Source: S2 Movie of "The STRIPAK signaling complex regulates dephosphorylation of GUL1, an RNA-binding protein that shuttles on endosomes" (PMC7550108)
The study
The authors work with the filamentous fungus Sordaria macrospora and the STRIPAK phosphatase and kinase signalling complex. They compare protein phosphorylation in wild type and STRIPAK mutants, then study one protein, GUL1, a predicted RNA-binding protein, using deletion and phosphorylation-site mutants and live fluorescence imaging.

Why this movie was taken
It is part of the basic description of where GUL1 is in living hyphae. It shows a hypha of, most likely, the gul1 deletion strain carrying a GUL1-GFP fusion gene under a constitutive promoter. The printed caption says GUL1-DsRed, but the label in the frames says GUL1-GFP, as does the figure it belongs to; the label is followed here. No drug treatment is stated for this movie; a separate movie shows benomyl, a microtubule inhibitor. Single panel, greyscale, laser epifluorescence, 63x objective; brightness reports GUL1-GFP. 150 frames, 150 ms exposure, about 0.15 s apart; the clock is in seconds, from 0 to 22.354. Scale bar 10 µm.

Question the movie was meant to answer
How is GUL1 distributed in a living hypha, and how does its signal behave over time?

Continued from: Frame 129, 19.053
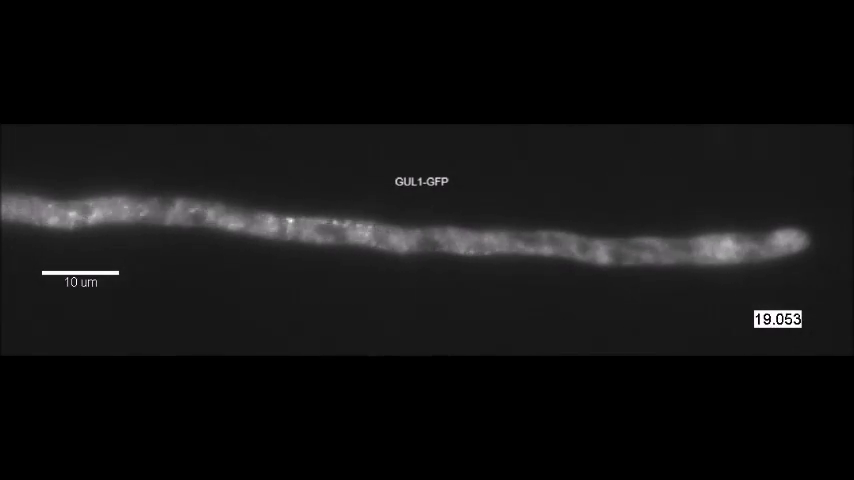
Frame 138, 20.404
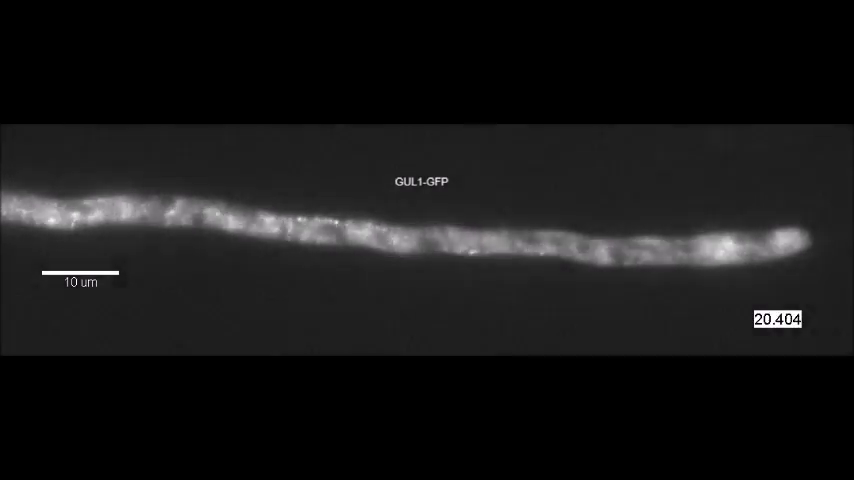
A GUL1 carrier turns back about 40 µm behind the apex, while GUL1 stays held at the dark organelle region. At the wall opposite the row, the punctum that had moved tipward stays in place until 19.65 s, then goes the other way, about 1.8 µm by 20.25 s, at roughly 3 µm/s. It meets the docked punctum it had left, which then looks brighter. Pause and reversal along one line suit a switch between opposing motors, or a hop to another microtubule.

In the oldest part, the GUL1-GFP cluster beside the organelle tightens into one compact spot by 19.35 s, so its weakening at 19.05 s was not dispersal. It barely shifts until 19.65 s, then becomes weaker and more irregular. By 20.25 s a short line of GUL1 runs from it across the hypha to the nearby wall, and is still there at 20.40 s. Particles may be leaving sideways, or a different set may have come into focus. About 3 µm farther from the tip, a patch sharpens into a punctum at 20.40 s, by more than the general brightening.

In the wall-side row, the newly arrived carrier moves on about 1.8 µm by 19.80 s, while a brighter punctum ahead keeps its place. The apical zones brighten only with the whole hypha.

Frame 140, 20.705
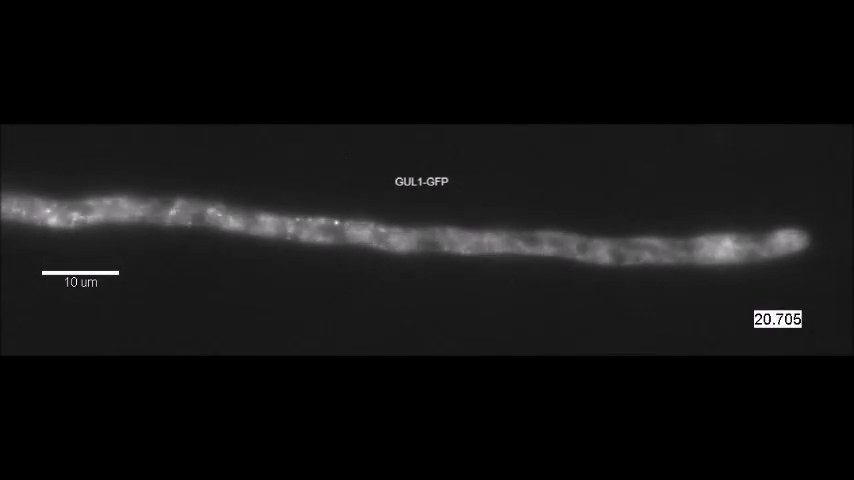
GUL1 stays largely parked over these 0.3 s, but one particle beside the holding area in the oldest part of the hypha starts to move. The patch that had sharpened into a punctum by 20.40 s keeps its place, so it looks docked rather than passing through. A second GUL1-GFP punctum appears about 1.2 µm across the hypha from it by 20.55 s, then shifts about 0.3 µm away from the tip. That would be about 2 µm/s, motor-like, but a single step is near the reading precision, and the particle may have entered from another focal plane. Whether it docks or passes through cannot be judged yet.

Beside the dark organelle region, the cluster weakens further while the line from it to the wall remains. A persistent line favours particles held along a structure over particles escaping sideways.

In the wall-side row farther tipward, the front punctum is now the most prominent and does not move, despite dimming of the whole hypha. Puncta at the opposite wall fade, but that dimming could account for much of their loss. The apical zones are unchanged.

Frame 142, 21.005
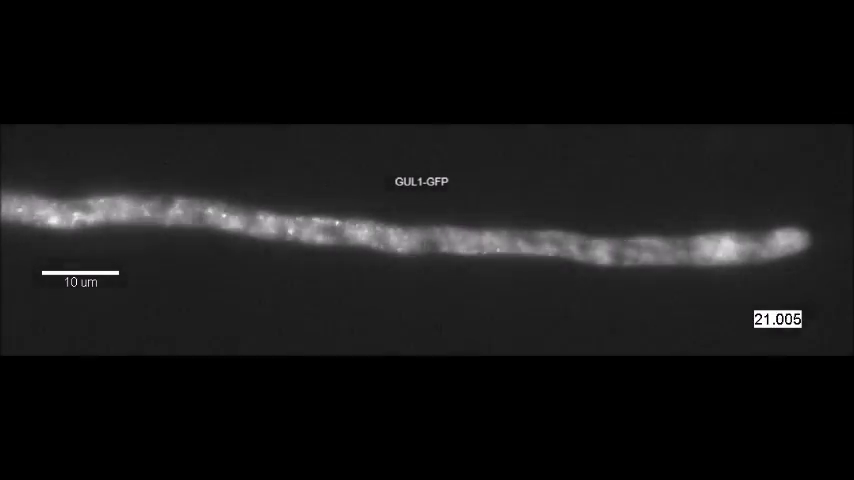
One GUL1 particle passes through the holding area in the oldest part of the hypha while its neighbour stays docked. The GUL1-GFP punctum that appeared there by 20.55 s moves about 0.4 µm farther from the tip by 20.85 s and, as a fainter and more diffuse patch, perhaps 0.7 µm more by 21.00 s. That is roughly 3 µm/s, in the same direction as its earlier small step, so it is probably a motor-driven carrier in transit that is leaving focus or blurring as it moves. A punctum about 3 µm farther back is too distant to be the same particle. The docked neighbour shifts by at most 0.1–0.2 µm, so cytoplasmic flow did not carry the traveller.

Beside the dark organelle region, the line of GUL1 sharpens and extends along the organelle's margin, which supports particles held along a structure. The wall-side row persists, and the opposite wall shows small puncta again as the whole hypha brightens, so their earlier fading need not mean dispersal. The apical zones remain diffuse.

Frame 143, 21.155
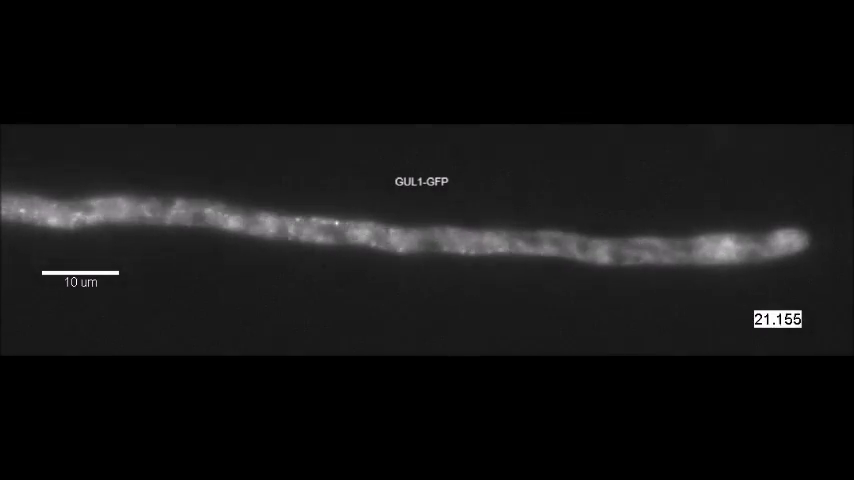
GUL1 stays mostly held over this single 0.15 s step. In the oldest part of the hypha, the docked GUL1-GFP punctum keeps its place. It looks weaker and flatter, but the whole hypha dims, so this does not show release. Beside the dark organelle region, the line of GUL1 still reaches the wall and curves along the organelle's margin. Its brightest point lies about 0.3 µm closer to the tip, which could be a particle creeping along the structure or a neighbour becoming more prominent.

The separate punctum about 4 µm behind the docked one also shifts about 0.3 µm tipward. That would be roughly 2 µm/s, like earlier runs, but one step this small is near the reading precision. The docked punctum between these two does not shift, which argues against streaming.

In the wall-side row farther tipward, the front punctum stays put and remains sharp despite the dimming, so it is still in focus and probably docked. The apical zones are unchanged.

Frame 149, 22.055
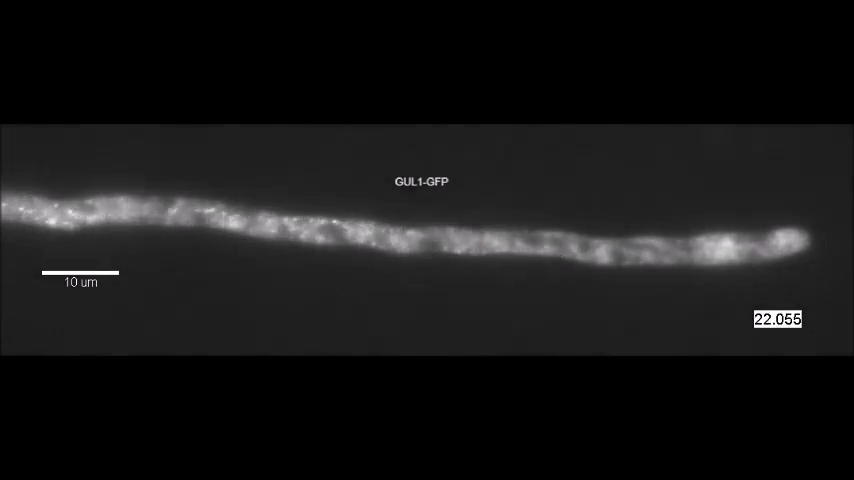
Two GUL1 carriers probably pass each other again in the oldest part of the hypha, while neighbours stay docked. The GUL1-GFP punctum about 4 µm behind the docked one creeps tipward from 21.15 s. The traveller that left the holding area at 20.55 s closes on it from the tipward side and reaches it by about 21.60 s, when the two look like one elongated spot. By 21.90–22.05 s they are two again, about 1.1 µm apart. The simplest reading is that one goes on tipward and the other away from the tip, as expected for opposing motors on neighbouring tracks. Because they merge, a bounce, with both reversing, cannot be excluded.

The docked punctum shifts by at most a few tenths of a micrometre. The line of GUL1 from the dark organelle region to the wall breaks up by about 21.61 s, while the row along the organelle's margin remains, so the margin is the more durable holding site.

In the wall-side row farther tipward, the front punctum weakens by 22.06 s although the whole hypha brightens, so it probably left or went out of focus. Tipward of this row, another particle moves tipward at about 2 µm/s. The apical zones remain diffuse.

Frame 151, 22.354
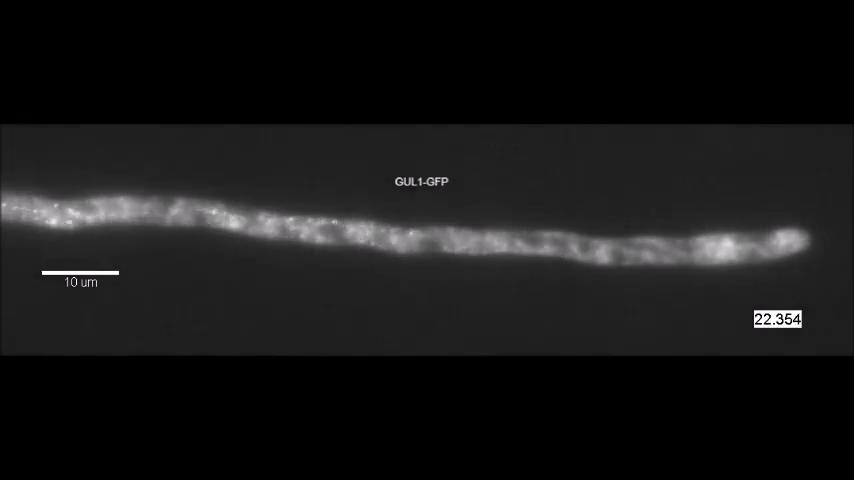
GUL1 remains mostly held during these last 0.3 s, while the two particles that met in the oldest part draw apart, to about 2.5 µm at 22.35 s, one on each side. In the wall-side row, the brightest GUL1-GFP punctum keeps its place, as does one at the opposite wall farther tipward. A small punctum just tipward of the row is distinct only at 22.21 s. The bright one about 6 µm ahead of it at 22.35 s is a separate particle, already there at 22.06 s after its tipward run and now nearly still. The puncta by the dark organelle region rearrange, but cannot be matched securely.

Over the whole movie, GUL1 forms a diffuse pool plus particles that pause, hold, turn round and run at about 2–3 µm/s in both directions. That favours motor-driven carriers, plausibly endosomes on microtubules, but carrier, mRNA content and track are not shown. The apex stays diffuse while it grows steadily, about 0.8 µm in 22 s or 2.3 µm/min, and no GUL1 particle was seen running into it.

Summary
GUL1 occupies this hypha both as a diffuse cytoplasmic pool and as small particles, clearest from about 45 µm behind the tip backward. Many particles make directed runs in both directions at about 2–3.3 µm/s. Tipward runs include one of about 17 µm at 2.7 µm/s (13.50–19.80 s), one of about 10 µm (7.80–12.00 s) and one along a wall of the oldest part (about 7.0–10.65 s, pausing at 7.80–8.10 s). Others run away from the tip, for example over about 11 µm at 13.95–18.45 s. Two carriers cross at 17.10 s and probably two more at about 21.60 s, and one turns back at 19.65 s. Neighbours stay docked and dark organelle regions barely shift, so streaming does not explain this. Particles also gather and disperse beside a dark organelle region (9.45–11.40, 14.85–18.00 and 18.75–20.25 s) and in a wall-side row farther tipward.

The apex and a zone about 10 µm behind it stay GUL1-rich and diffuse. The apex grows steadily, about 0.8 µm over the movie or 2.3 µm/min, while that zone moves by 0.1 µm or less.

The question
GUL1 is distributed through the cytoplasm and also concentrated in particles that switch between holding and moving. The movie answers the distribution part clearly: diffuse signal and puncta coexist throughout, with aligned puncta at 14.404, 20.404 and 22.354 s. It also answers the dynamics: traffic is two-way, with pauses and turns, and tipward movement is seen somewhat more often than the reverse. Crowding and focus changes leave individual matches uncertain, so net delivery is not measured. Carrier, track and mRNA content are not labelled here. In the companion benomyl movie, the same measurement finds held signals but about 40 times fewer fast tracks, which supports microtubules as tracks, although that is another, wider hypha. In the companion dual-label movie, GUL1-DsRed and GFP-Rab5 share trajectories, which supports early endosomes as carriers, although in a merged image colours can leak. In Neurospora too, GUL-1 aggregates travel in a microtubule-dependent way (PMC10512220), and fungal early endosomes run both ways on kinesin-3 and dynein (PMC4148197). The constitutive promoter may alter the pool's size.

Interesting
1. GUL1 repeatedly gathers beside one dark organelle region, and some fillings coincide with carriers running into its margin (about 14.85–16.05 and 18.45–18.90 s). The narrowed cytoplasm may slow carriers, or the organelle may tether them. The gathering is fairly secure, its cause is not. Co-imaging vacuole, nuclear and microtubule markers in confocal stacks would separate these.

2. No fast runs are found in roughly the last 30 µm, and one carrier turns back about 40 µm behind the apex. Carriers might unload or turn before the apex, or GUL1 might leave particles near the growth zone. Sharp particles much dimmer than the runners seen farther back would still have been detected there, but out-of-focus ones would not, so confidence is moderate. Confocal imaging, photobleaching near the tip, and phosphorylation-site mutants would test it.

3. The zone about 10 µm behind the apex keeps its place while the tip advances. It could be a stable cytoplasmic domain with concentrated GUL1, or simply thicker, organelle-poor cytoplasm. Confidence in the difference is moderate, in its meaning low. Minutes-long imaging with free red fluorescent protein as a volume control would show whether GUL1 is truly enriched and whether the zone eventually follows the tip.

